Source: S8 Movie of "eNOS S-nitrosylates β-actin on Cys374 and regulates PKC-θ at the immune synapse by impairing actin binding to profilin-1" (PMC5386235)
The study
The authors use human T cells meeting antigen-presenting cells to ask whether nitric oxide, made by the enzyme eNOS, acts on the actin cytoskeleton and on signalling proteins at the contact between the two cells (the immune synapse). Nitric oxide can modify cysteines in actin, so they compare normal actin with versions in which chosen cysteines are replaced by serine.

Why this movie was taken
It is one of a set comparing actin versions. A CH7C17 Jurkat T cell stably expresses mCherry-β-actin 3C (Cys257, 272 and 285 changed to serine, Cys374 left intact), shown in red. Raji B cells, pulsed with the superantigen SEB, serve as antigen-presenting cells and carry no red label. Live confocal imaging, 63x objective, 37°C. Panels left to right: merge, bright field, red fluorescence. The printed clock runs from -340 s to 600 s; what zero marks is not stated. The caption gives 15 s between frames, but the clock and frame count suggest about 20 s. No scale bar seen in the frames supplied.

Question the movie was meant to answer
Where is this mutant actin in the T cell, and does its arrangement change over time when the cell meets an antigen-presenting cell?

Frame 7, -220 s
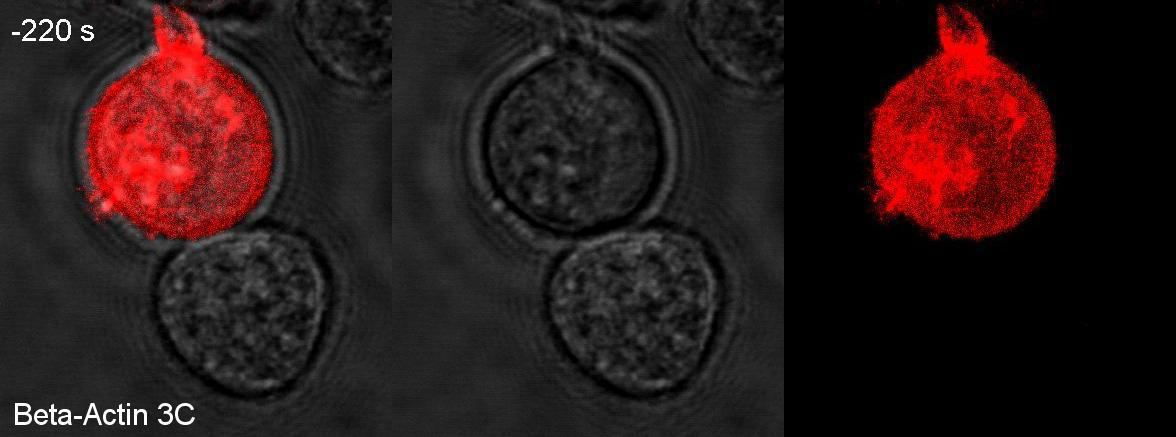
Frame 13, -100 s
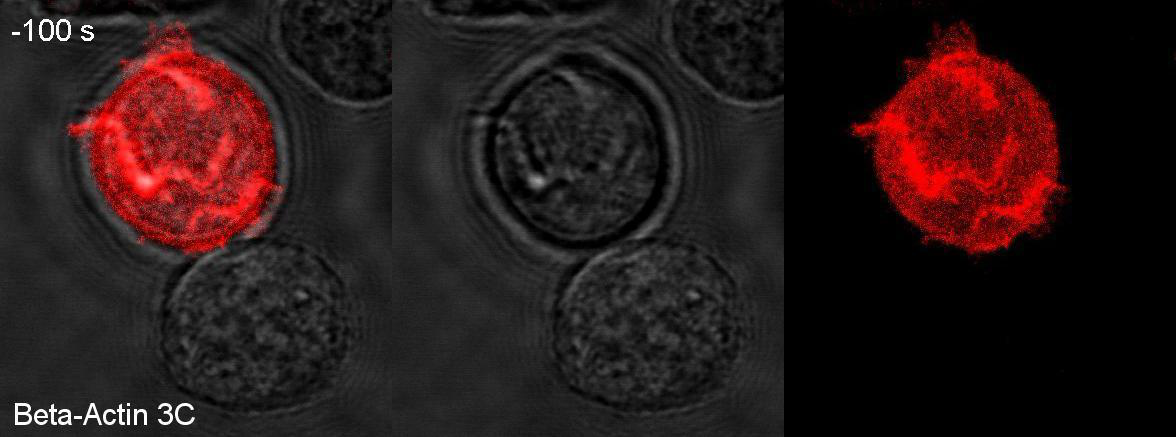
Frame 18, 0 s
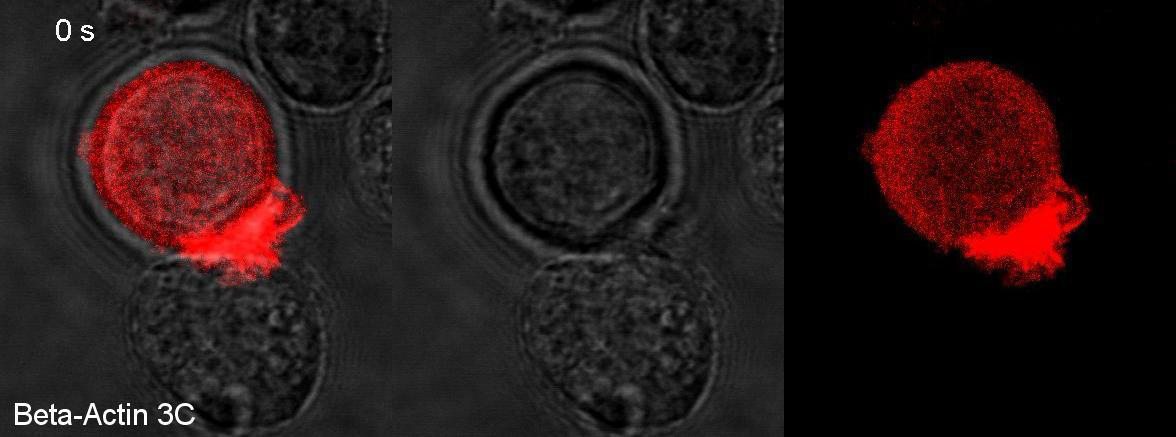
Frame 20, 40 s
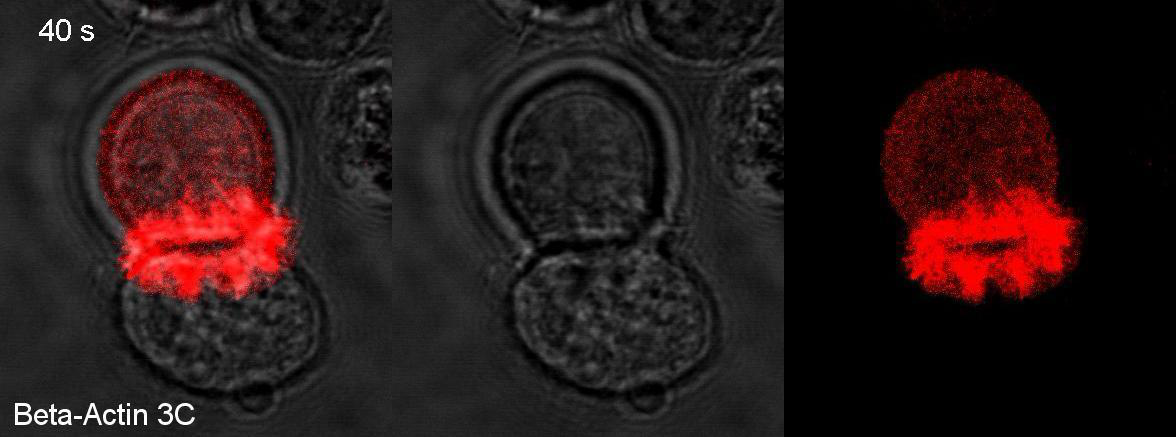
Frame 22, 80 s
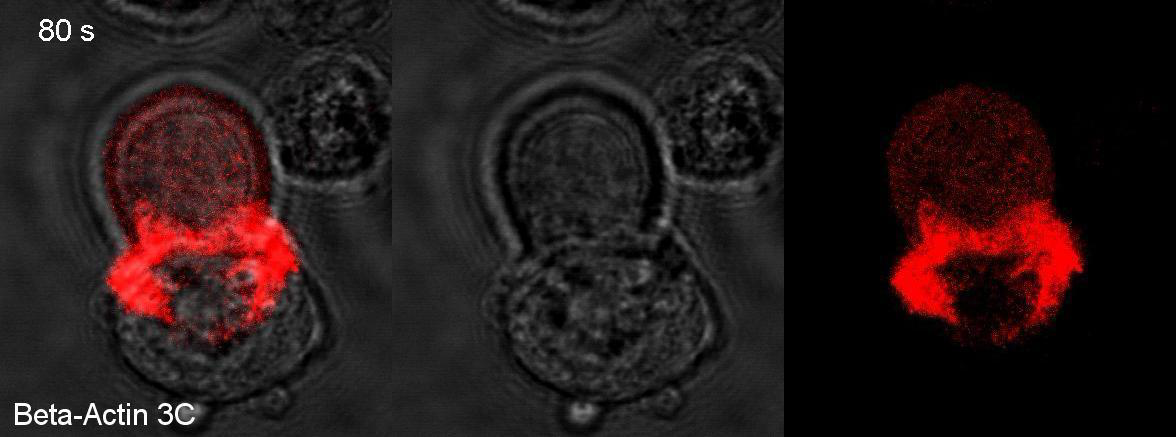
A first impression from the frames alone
Two short-lived actin foci and a delay of about three minutes precede an abrupt switch to synapse assembly. Seen: the Raji cell touches by -220 s. Actin 3C foci appear at the contact at -200 s and -120 s, and each is gone within about 20 s. A lasting focus appears only at -40 s, and a dense sheet has formed by 0 s. Inference: the T cell may sample and reject the contact until a signalling or adhesion threshold is crossed, or the SEB-rich patch may be reached late. Known: receptor triggering can be followed by actin responses within tens of seconds, so a long silent touch needs an explanation. It is one cell, so the delay could be chance.

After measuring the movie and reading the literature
Touch can precede synapse assembly by minutes
In two of three T cells with normal or nearly normal actin, the outlines of T cell and partner met three to four minutes before the dense actin contact formed, but the brief actin flickers seen meanwhile are no larger than ones this cell made at the same spot with no partner there.

The decisive tests are missing: these movies have no calcium or receptor signal, no antigen-free control and no volume imaging. What follows concerns actin and outlines only, in single planes.

A T cell carrying red 3C actin is met by an unlabelled Raji B cell. Their outlines abut from about -220 s and stay close, yet no dense actin sheet appears until 0 s. The delay is visible; membrane contact is inferred.

The two brief foci are also visible, but they are small and not clearly gone after 20 s. This cell extends and withdraws protrusions all round its edge. At -320 to -300 s, with no Raji cell near, it made one where contact would later occur: actin outside the rim there was 1546-1855 units, fell to 53 by -240 s, and was only 403 and 1127 at the two foci. So two of two foci fall within what this cell does without a partner, although that comparison rests on one earlier protrusion. The first reader listed such activity as a refutation.

The lasting focus lies to the right of the contact centre, joined to a protrusion that grew on the right flank from -100 s, and the sheet fills from right to left. It is tempting to say that assembly waits for an active ruffle to meet the B cell. S6 fits, since a spiky front touches first and the sheet follows in 60-90 s. S7 does not fit. There, with wild-type actin, ruffles overlapped the Raji edge from -260 to -180 s, left it by -140 s, returned at -40 s and became a sheet at 0 s. Ruffle contact was therefore not enough in one of three cells, and I have withdrawn that reading as favourite. S7 instead favours the first reader's idea of visits without commitment, though its front ruffled before touch too, so its visits are not shown to be a response to the contact. S9, with C374S actin, makes no clear ring.

In sum, a lag of three to four minutes occurs in two of three scoreable cells and is not peculiar to 3C. Its cause is undetermined.

Fig 9B and 9C print both delayed cells at -200 s, so the lag can be seen in the paper, but the passages read do not discuss it. Fig 8E and S7 Fig show only 20-minute fixed conjugates. A 45 s silent phase followed by a pushing protrusion is published for anti-CD3 beads, and brief probing contacts that raise calcium before a stable synapse are known. What remains is a longer lag in two cells. Fast volumetric actin and calcium imaging with and without SEB would decide whether the visits matter.

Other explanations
(1) Sampling and rejection, or a threshold crossed late (about 20%): for, S7 shows actin visiting, leaving and returning before assembly. Against, in the main movie the foci do not exceed that cell's own free-edge activity; S7's front ruffles all along, including before touch, so its visits have no contact-specific test either.
(2) Assembly triggered when a lamellipodium meets the Raji cell (about 15%): order fits 2 of 3 non-C374S cells (main; S6, where a spiky front touches first); contradicted in 1 of 3 (S7, where ruffles overlap the Raji outline more than 200 s before assembly).
(3) Apparent contact only, at different heights (about 10%): single plane; cannot be tested. Against, spacing is stable for 200 s. In S7 overlap could also be above or below the Raji cell.
(4) Patchy SEB reached late (under 5%): untestable.
(5) Effect of 3C actin (under 5%): delay also occurs with wild-type actin in S7, one cell.

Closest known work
Nearest: PMC3091878 (opened): anti-CD3 bead contact, silent phase 45+/-7 s, then a pushing protrusion, calcium at 88+/-20 s. Same: touch, silence, sudden actin-based protrusion. Differs: bead, shorter lag, protrusion emerges between the cell body and the bead. Left as new: only a longer lag (about 180-260 s) with SEB-Raji partners in two cells.
PMC8222282 (opened): brief microvillar T-B contacts raise calcium before a stable synapse. Same: probing before commitment; differs: calcium, smaller structures. It argues that early touches need not be silent.
PMC3890291 (opened): GFP-actin Jurkat with SEE-Raji, actin gathers shortly after contact, then lamellipodial protrusion. Same system; no long delay in passages read.
PMC8302442 (opened): CTLs make several contacts and commit at a rate set by signal strength.
PMC7399036 (review, opened): protrusions probe APCs; early receptor clusters at the leading edge; continued searching after contact is left open.
Negulescu 1996 on T-cell polarity and antigen sensitivity: only its citation was seen, a lead.

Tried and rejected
Foci as contact-specific in this movie: not supported. My first preferred reading, that a ruffle's arrival starts assembly: contradicted in S7 by a check and demoted. Splice, bleaching, saturation: not supported. 3C-specific delay: not supported by one wild-type cell. Whole-cell p95/median as onset detector elsewhere: unreliable, since polarised fronts are already bright. S1, S2: no usable pre-contact phase. Figure-to-frame matching by computer: figures not in the sandbox. Automatic tracking failed in frame 21, unused. Circle fits for Raji in S7 have scores of 0.45-1.0, so edge counts are approximate, but the overlays follow the outline.

